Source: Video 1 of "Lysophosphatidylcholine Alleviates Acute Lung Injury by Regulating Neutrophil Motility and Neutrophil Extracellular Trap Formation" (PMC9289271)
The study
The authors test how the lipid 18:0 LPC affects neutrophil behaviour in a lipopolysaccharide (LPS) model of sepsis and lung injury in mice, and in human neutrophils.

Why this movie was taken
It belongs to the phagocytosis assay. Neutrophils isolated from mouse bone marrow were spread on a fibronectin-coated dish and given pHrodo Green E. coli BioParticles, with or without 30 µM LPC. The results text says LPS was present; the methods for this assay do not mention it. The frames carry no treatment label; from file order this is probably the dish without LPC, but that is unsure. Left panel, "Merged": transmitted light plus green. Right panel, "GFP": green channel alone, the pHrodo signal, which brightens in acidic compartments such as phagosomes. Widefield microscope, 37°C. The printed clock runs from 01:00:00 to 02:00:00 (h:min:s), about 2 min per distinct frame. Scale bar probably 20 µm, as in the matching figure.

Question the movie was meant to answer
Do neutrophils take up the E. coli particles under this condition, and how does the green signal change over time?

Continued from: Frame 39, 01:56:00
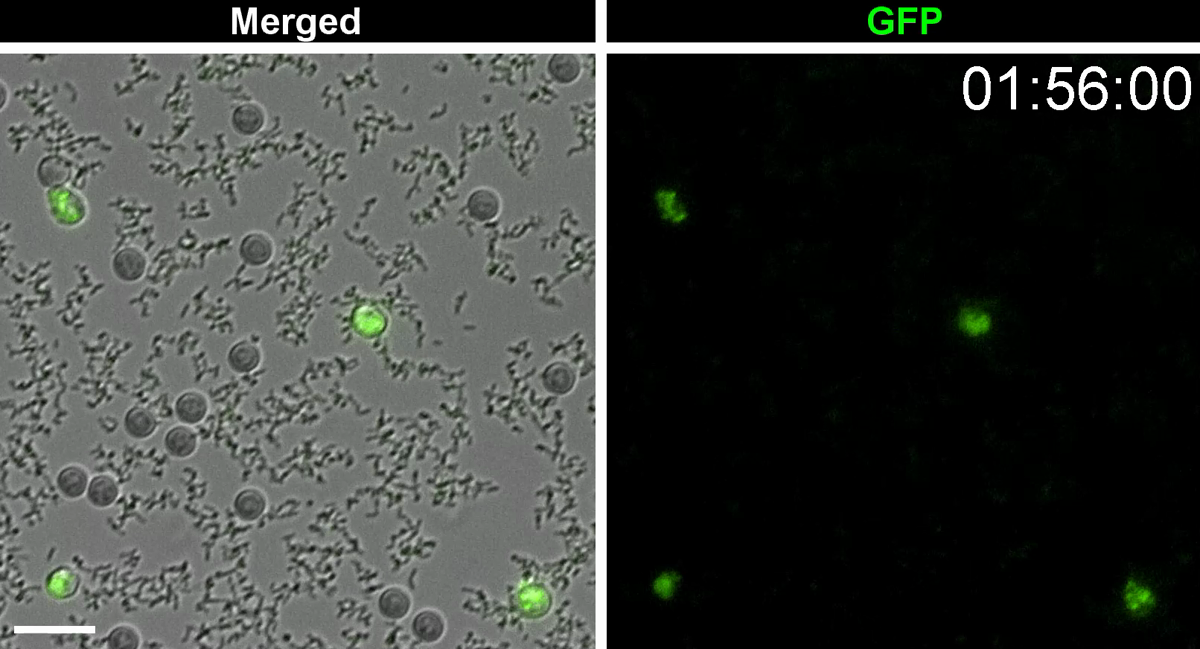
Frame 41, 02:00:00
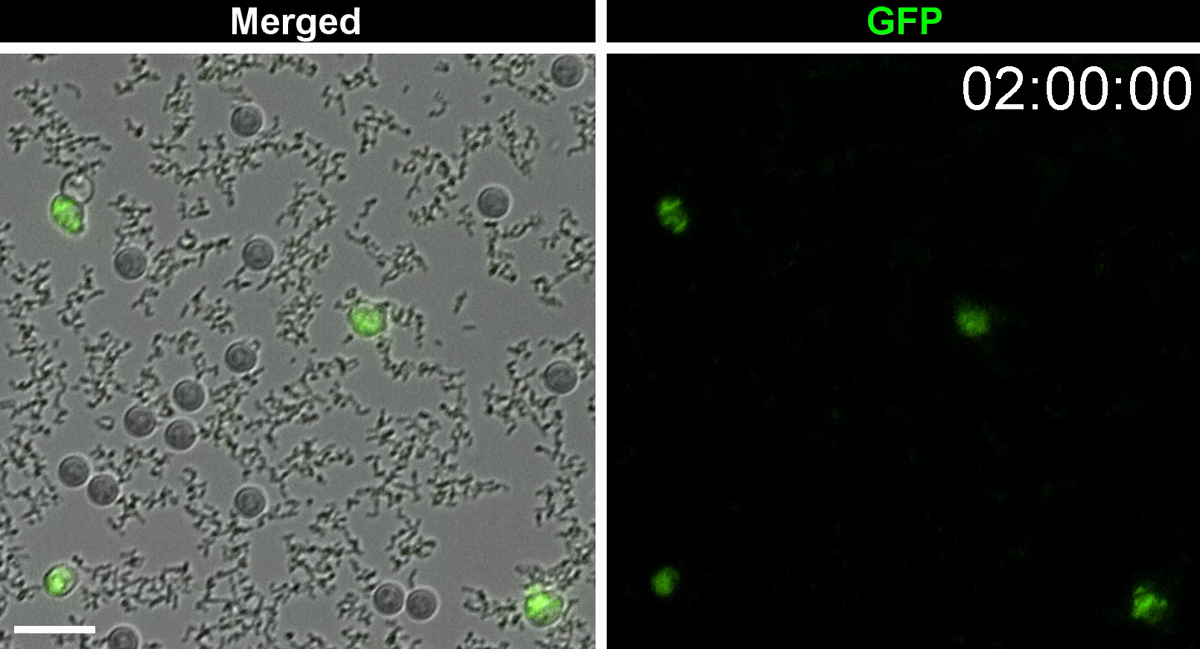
The four feeders end the hour rearranging prey they already hold, with little sign of new uptake in these last minutes. In the upper-right neutrophil, the pHrodo signal is a compact, bright oval at 01:58 but dimmer and hazier by 02:00, its whole-cell total down by about a fifth since 01:56 while the cell barely moves and its edge blurs. That reversal fits changing focus or phagosome position, so part of its late peak was probably optical, yet it still holds more than twice its signal at 01:00.

The upper-left feeder stretches at 01:58, splitting its signal into two lobes, then shortens as they regather. Its pale neighbour swings about 7 µm around its rear, still loosely tethered. The bottom feeder creeps about 3 µm and keeps its high signal, particles still around it, and the lower-left one stays put. The round, unlabelled bottom pair drifts into contact, while cells in the left cluster separate slightly.

Over the hour acidified signal grew several-fold in the other three feeders, to which phagosomes of both early and later prey may contribute. No fifth neutrophil showed acidified prey, so visible phagocytosis stayed with roughly one cell in five. Dark uptake remains possible.

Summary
Neutrophils clear bacteria by crawling to them, wrapping actin-driven membrane around them and acidifying the resulting phagosome, which pHrodo on the particles reports. Here four of about 21 neutrophils already held acidified E. coli at 01:00, mostly as dim or scattered spots. Those four did all the visible feeding, and their whole-cell signal grew through most of the hour: more than twofold in the upper-right cell, about fivefold in the bottom one, sixfold in the lower-left and ninefold in the upper-left. Black clipping may exaggerate the weakest starting values. Between 01:00 and 01:22 the upper-right cell alternately elongated and rounded as it moved from clump to clump, and particles disappeared along its path.

Gains came at different times. The upper-left and lower-left cells rose fairly steadily, although the lower-left barely travelled. The bottom cell kept crawling, ending roughly 30 µm from its start, and paused near a plateau from 01:26 to 01:50 before rising again. The upper-right cell lost about a quarter between 01:26 and 01:32, passed its earlier peak by 01:52, reached a maximum at 01:56 and fell by 02:00; focus probably contributes. The other neutrophils stayed unlabelled and, apart from one brief angular shape at 01:14–01:16, round, apparently drifting rather than crawling.

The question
Yes, some neutrophils take up the particles, and their signal rises. Signal confined to four cells that carry it as they crawl, while free rods stay nearly dark, supports internalised, acidified prey. Comparing 01:00, 01:22 and 01:56 shows the continuing rise, much of it after 01:22. Whole-cell totals should not rise with rounding, and the cells do not brighten in step, so a display change is unlikely. Particle cover along three feeders' paths also thins while distant patches do not, though some particles are dragged aside. The number of labelled cells never rises above four.

This movie's title card names no treatment, whereas the companion's reads "after LPC administration", so this is very probably the dish without LPC. The companion also ends with four bright neutrophils, of similar total brightness, plus one with two small spots, but two of its bright four were dark at 01:08 and lit up by 01:16 and 01:30. One field each, with sparser particles in the companion, cannot establish an LPC effect. The first hour is missing, individual engulfment events are not resolved, and dark phagosomes cannot be excluded.

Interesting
1. Feeding and shape change go together. The labelled cells elongate and round repeatedly, while round neighbours beside particles mostly keep their shape and drift. In the companion dish, two dark neutrophils with irregular shapes moved about before they lit up, so motility can precede visible feeding. Priming, maturity, adhesion or viability could set the split. I am confident of the split, not its cause. Test by imaging from particle addition with viability, maturity and integrin-activation markers.

2. Feeders tow unlabelled neighbours. The bottom cell's companion detached by 01:24, whereas the upper-left cell's partner swung around and over it yet stayed attached to the end. Adhesion molecules or sticky debris could form the tether. I am fairly confident of the contact but not of its basis. Test with β2-integrin blockade, DNase and membrane dye.

3. Acidified signal rises in bursts and pauses. The bottom feeder dragged particles through its plateau, then gained about a quarter between 01:52 and 01:56. New phagosomes might stay alkaline at first, as in human neutrophils (PMC6405516), and acidify later; uptake may itself be intermittent, or focus may change. I am unsure. Test with confocal imaging, a pH-insensitive second label, an outside-particle stain and NADPH oxidase inhibition.

